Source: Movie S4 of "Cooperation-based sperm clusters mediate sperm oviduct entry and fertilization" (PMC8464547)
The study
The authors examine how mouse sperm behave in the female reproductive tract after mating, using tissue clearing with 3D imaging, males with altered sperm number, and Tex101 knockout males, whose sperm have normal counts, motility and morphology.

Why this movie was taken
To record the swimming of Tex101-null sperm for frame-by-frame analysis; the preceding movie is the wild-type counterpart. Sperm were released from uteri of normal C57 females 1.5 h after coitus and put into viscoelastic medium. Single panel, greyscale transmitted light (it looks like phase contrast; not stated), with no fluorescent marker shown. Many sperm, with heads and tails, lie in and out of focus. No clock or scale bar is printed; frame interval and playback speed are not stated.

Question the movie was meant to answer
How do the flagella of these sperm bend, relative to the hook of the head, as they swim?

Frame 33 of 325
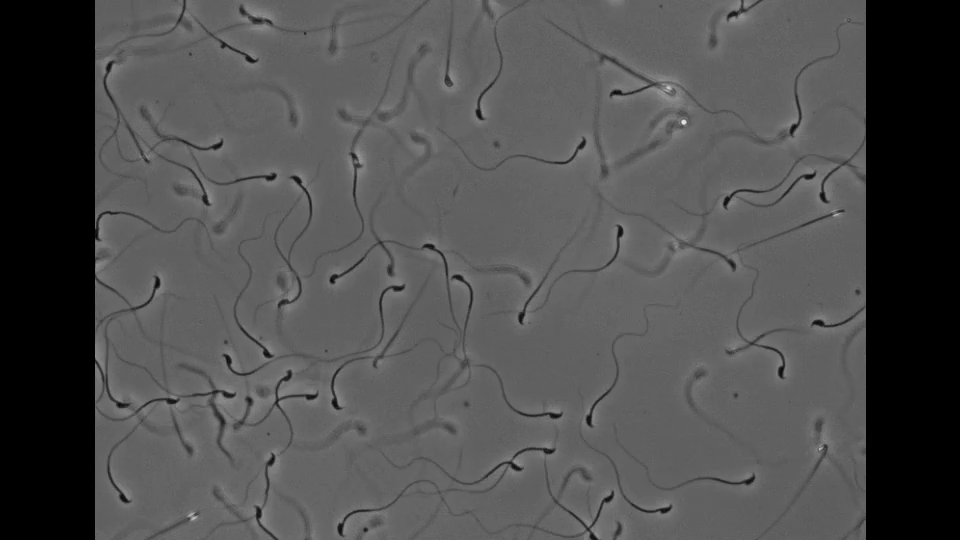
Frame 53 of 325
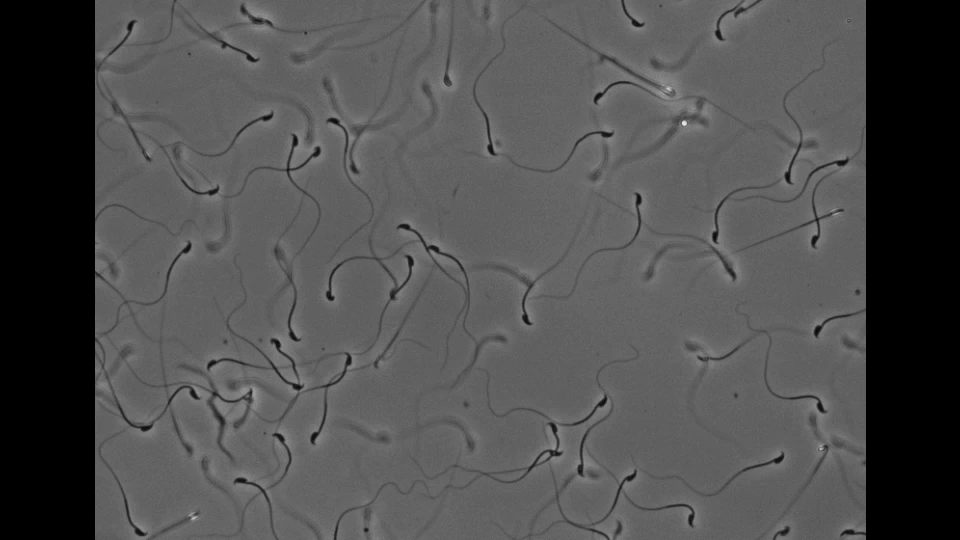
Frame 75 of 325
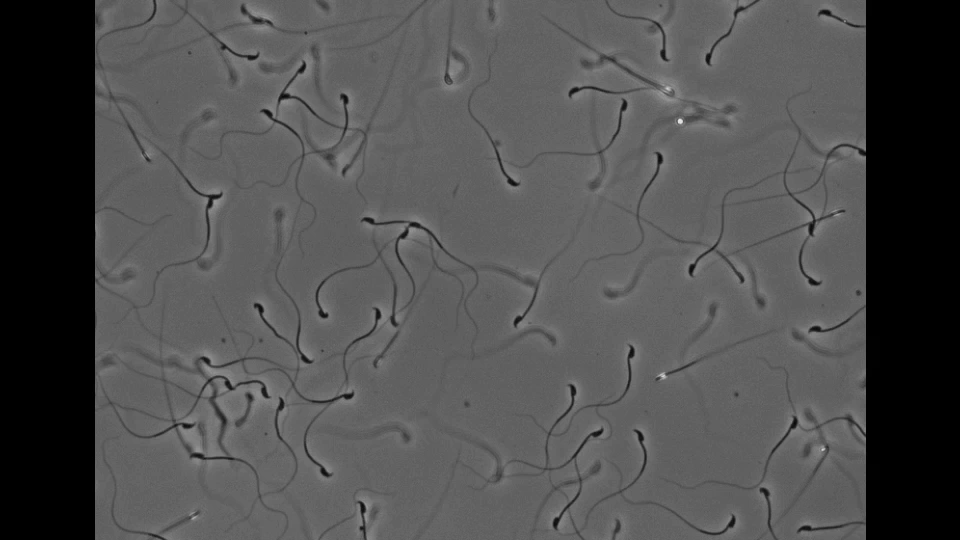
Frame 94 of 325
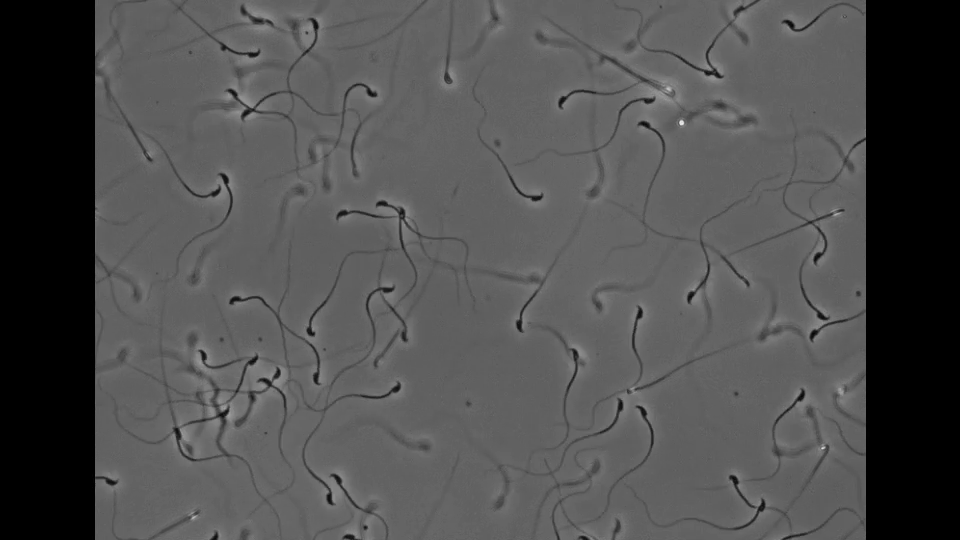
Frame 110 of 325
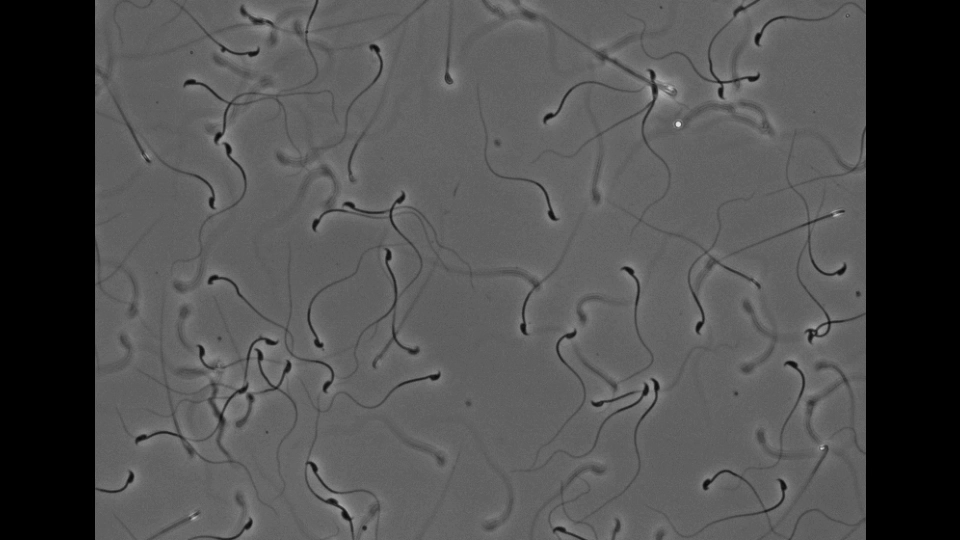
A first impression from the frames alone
Bias changes sign with bend size: ordinary bends are mostly pro-hook, the tightest curls mostly anti-hook. Seen: bends above 45 degrees favour pro-hook, yet those above 80 degrees favour anti-hook (89 to 35 in my summary). A simple shift of mean curvature should push ordinary and extreme bends the same way. Inference: two bending modes may coexist, a frequent moderate pro-hook beat and a rarer, deeper anti-hook curl, perhaps under different signals, so the knockout may make the deep anti-hook mode rarer rather than simply tilt the beat. A few strongly curling cells could also supply most of the extreme bends.

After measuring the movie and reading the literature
Mutant sperm tails bend away from hook variably
In the one movie of Tex101-null sperm, all 52 cells with enough beats bent the tail toward the head's hook by a steadier amount than they bent it away, so in the pooled cells ordinary bends were mostly hookward while the tightest pointed away; normal sperm, in one movie, showed a weaker form of this, placed about 24 degrees further from the hook.

The mouse sperm head carries a hook, so each tail bend is pro-hook or anti-hook. The first reader saw that in this Tex101-null movie moderate bends are mostly pro-hook while the tightest are anti-hook, and proposed two bending modes.

What cannot be settled comes first. There is one movie per genotype, identified by file order, and no second null movie. The main test, whether anti-hook depth has one peak or two, is undecided: null troughs pass a one-mode test, but so do data simulated from overlapping modes, and wild-type troughs fail it (p=0.015).

The pattern is there. Repeated frames were removed and tracing and hook side checked by eye. In 64 tracked cells, bends beyond 45 degrees split 813 pro-hook to 626 anti-hook, and beyond 80 degrees 17 to 255. It is a property of the pool more than of each cell: 18 of 64 show both halves themselves. It also fails close to the head, at 20 px. It is not due to one or two cells: 47 of 64 curl beyond 80 degrees anti-hook.

The interpretation holds in part. All 47 deep-curling cells also bend pro-hook, and deep beats do not come in bouts. In 52 of 52 null cells the pro-hook peak varies less than the anti-hook trough (45 of 52 by a robust measure); in wild type 16 of 21. Wild-type bends moved to the null mean show the same sign change in 86% of cell resamples. A shift can therefore do what the first reader thought it could not. Yet a pure shift is rejected: null cells keep 4.0 points more deep anti-hook bends (2.5 to 5.4) and stronger skew. I favour one skewed beat, moved toward the hook and skewed further; the cause is untested. The suggestion that deep anti-hook bends are rarer in the null is right for these movies (6.9% of traces against 13.0%; cell-bootstrap difference 2.3 to 10.3 points).

The paper already states and draws prolonged pro-hook and brief anti-hook bending, so the main point is in print. It also plots a tighter maximal anti-hook bend in the null; here null peaks average shallower under eight definitions, although 7 to 20 of 64 null cells exceed the wild-type median. The panel uses maxima from four mice, so this is a discrepancy to check. Pro-hook and anti-hook states are known in mouse sperm (PMC4440731), but as sustained states.

Faster imaging of isolated cells from several males would show whether depth within a cell has one peak or two.

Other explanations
1. Two modes (frequent shallow and rarer deep anti-hook curl), about 0.22. Test needed: is trough depth bimodal? Null troughs (449): one-mode test p=0.43, but that test also passes data simulated from the fitted two-Gaussian mixture (p 0.93-0.97) and catches only better-separated modes (p 0.00), so it cannot exclude overlapping modes. BIC: one Gaussian 4451, two 4415, skew-normal 4420. Wild type (192): 1840, 1800, 1810; one-mode p=0.015. Thus two Gaussians fit slightly better in both. Against: no positive run of deep beats; pro-hook peaks beside deep and shallow troughs are equal.
2. A small subset of curling cells, about 0.05: 47 of 64 contribute. For it: deep-trough share varies between cells more than binomial (0.069 against 0.028).
3. Tracing or hook-side error, about 0.03: extremes look right by eye; overlaps mainly inflate deep pro-hook counts.
4. Sampling or crowding, about 0.05: about 6 to 7 unique frames per beat; trough depth follows beat duration (rho -0.73 null, -0.61 wild type), so fast beats may look shallow; the main field is more crowded. Could alter the genotype difference; not separately tested.

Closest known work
PMC8464547 (source, opened): nearest; same cells, same prolonged pro-hook and brief anti-hook bends. Left as new: counts by bend size, steadier pro-hook half per cell, the weaker form in wild type, and the disagreement on anti-hook depth.
PMC4440731 (opened): nearest other paper. Ejaculated mouse sperm after 2 h capacitation are >90% pro-hook with brief anti-hook switches; epididymal sperm switch; two calcium routes proposed. Differs: sustained dominant-bend states, while here both bends occur in the same cells without bouts.
PMC4354980 (opened, passages): asymmetric mouse sperm beats and rolling; no bend-size split by hook side in those passages.
PMC5680276, PMC8536318 (search openings only): second-harmonic asymmetry in human sperm; SPATA33/calcineurin. Background leads.

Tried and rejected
Pure shift (rejected). Few-cell origin (rejected). Bouts of deep curls (no positive correlation). Trade-off between pro- and anti-hook halves (rho near 0). Dip test had no positive control; replaced by a one-mode test with simulated controls. First tracker broke fast cells, replaced. Repeated frames removed; drift about 1 px. Two scripts stopped on errors and were rerun.

